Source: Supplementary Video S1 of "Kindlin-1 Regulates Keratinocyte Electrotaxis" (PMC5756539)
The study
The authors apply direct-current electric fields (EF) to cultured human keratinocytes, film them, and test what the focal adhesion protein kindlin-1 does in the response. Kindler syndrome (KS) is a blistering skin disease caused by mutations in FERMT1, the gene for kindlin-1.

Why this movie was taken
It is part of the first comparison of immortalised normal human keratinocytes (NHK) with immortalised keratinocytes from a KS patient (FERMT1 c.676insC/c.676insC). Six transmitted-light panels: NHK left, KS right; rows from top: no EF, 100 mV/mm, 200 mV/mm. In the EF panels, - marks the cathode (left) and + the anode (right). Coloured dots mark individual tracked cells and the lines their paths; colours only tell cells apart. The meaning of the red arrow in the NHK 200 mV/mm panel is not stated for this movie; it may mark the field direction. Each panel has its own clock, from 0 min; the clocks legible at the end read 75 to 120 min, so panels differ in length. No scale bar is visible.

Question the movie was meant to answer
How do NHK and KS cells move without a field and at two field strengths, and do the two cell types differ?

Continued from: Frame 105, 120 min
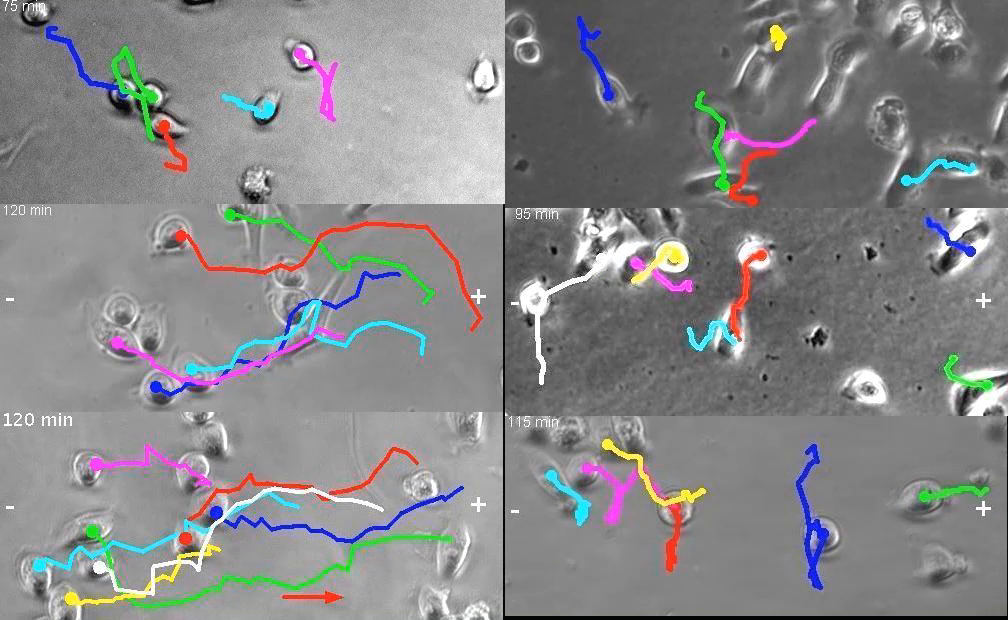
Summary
Keratinocytes crawl by protruding a lamellipodium, gripping matrix through integrins and releasing the rear; an electric field can bias where the front forms. Kindlin-1, with talin, activates integrins and is expected to be disrupted in KS cells. Normal cells began biasing toward the cathode by 5-15 min at 200 mV/mm, and by 30 min all twelve tracked cells in both fields had net cathodal displacement. They kept it to 120 min, correcting detours; at 100 mV/mm, cells with anodal tails withdrew them as their bodies moved cathodally (75 and 95 min). Without a field, normal cells wandered and doubled back. KS cells attached, changed shape and crawled, some far. At 200 mV/mm the most motile one crossed the field until about 65 min, then reversed; it and a second cell ended as smooth, round, stationary bodies, while three of six cells stepped cathodally by 105 min and four by 115 min. At 100 mV/mm KS cells showed no shared cathodal course. Field sensing or its link to polarity is probably weakened, but the tracks cannot locate the defect: besides integrin activation, EGFR is reduced in kindlin-1-deficient KS keratinocytes with this mutation (PMC6345584).

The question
The movie answers partly. Normal cells clearly steer cathodally at both strengths and not without a field (75 and 120 min frames). KS cells clearly differ: directed movement toward the cathode is absent at 100 mV/mm and patchy at 200 mV/mm, with four of six net cathodal at 115 min. However, three of six KS cells without a field moved the same way, two of them about as far and well beyond stage drift, so residual steering is unproven. Whether basic motility is also reduced remains open: KS field paths are mostly shorter, but scale is unknown, clocks differ and the KS no-field sequence briefly replays earlier images; another kindlin-1-deficient line moved more than normal cells (PMC3679067). Few cells and one patient line prevent attributing the difference to kindlin-1 alone from this movie. In a companion movie, six of six tracked cells labelled KS_WT, probably KS cells given wild-type kindlin-1, moved cathodally at 200 mV/mm, while KS cells largely converged into a cluster.

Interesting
First, normal cells gained similar average cathodal ground on screen at 100 and 200 mV/mm by 40 and 120 min. Steering may already be saturated at 100; in other keratinocytes the threshold lies between 25 and 50 mV/mm (PMC4437307). Confidence is low to moderate, because magnification may differ. Test with 10-200 mV/mm at fixed scale.

Second, six of seven tracked KS cells at 100 mV/mm ended about a cell diameter anodal, counting the longest-path cell only until its track swaps to an incoming cell, against four of six cathodal at 200 mV/mm. Stage drift there was slight and cathodal. Opposing pathways might be unmasked when integrin activation is weak; HaCaT keratinocytes go to the anode at 100 mV/mm (PMC11763975). Wandering and attraction to neighbours remain possible, so confidence is low. Test with many cells, field reversal and FERMT1 re-expression.

Third, the most motile KS cell travelled across the field, then retraced part of its path and rounded up. Its front and rear may swap without the field choosing between them, or its adhesions may have failed. The behaviour is clear, its meaning uncertain in one cell. Image PI3K activity, actin and active β1 integrin in KS and FERMT1-rescued cells, with and without field.

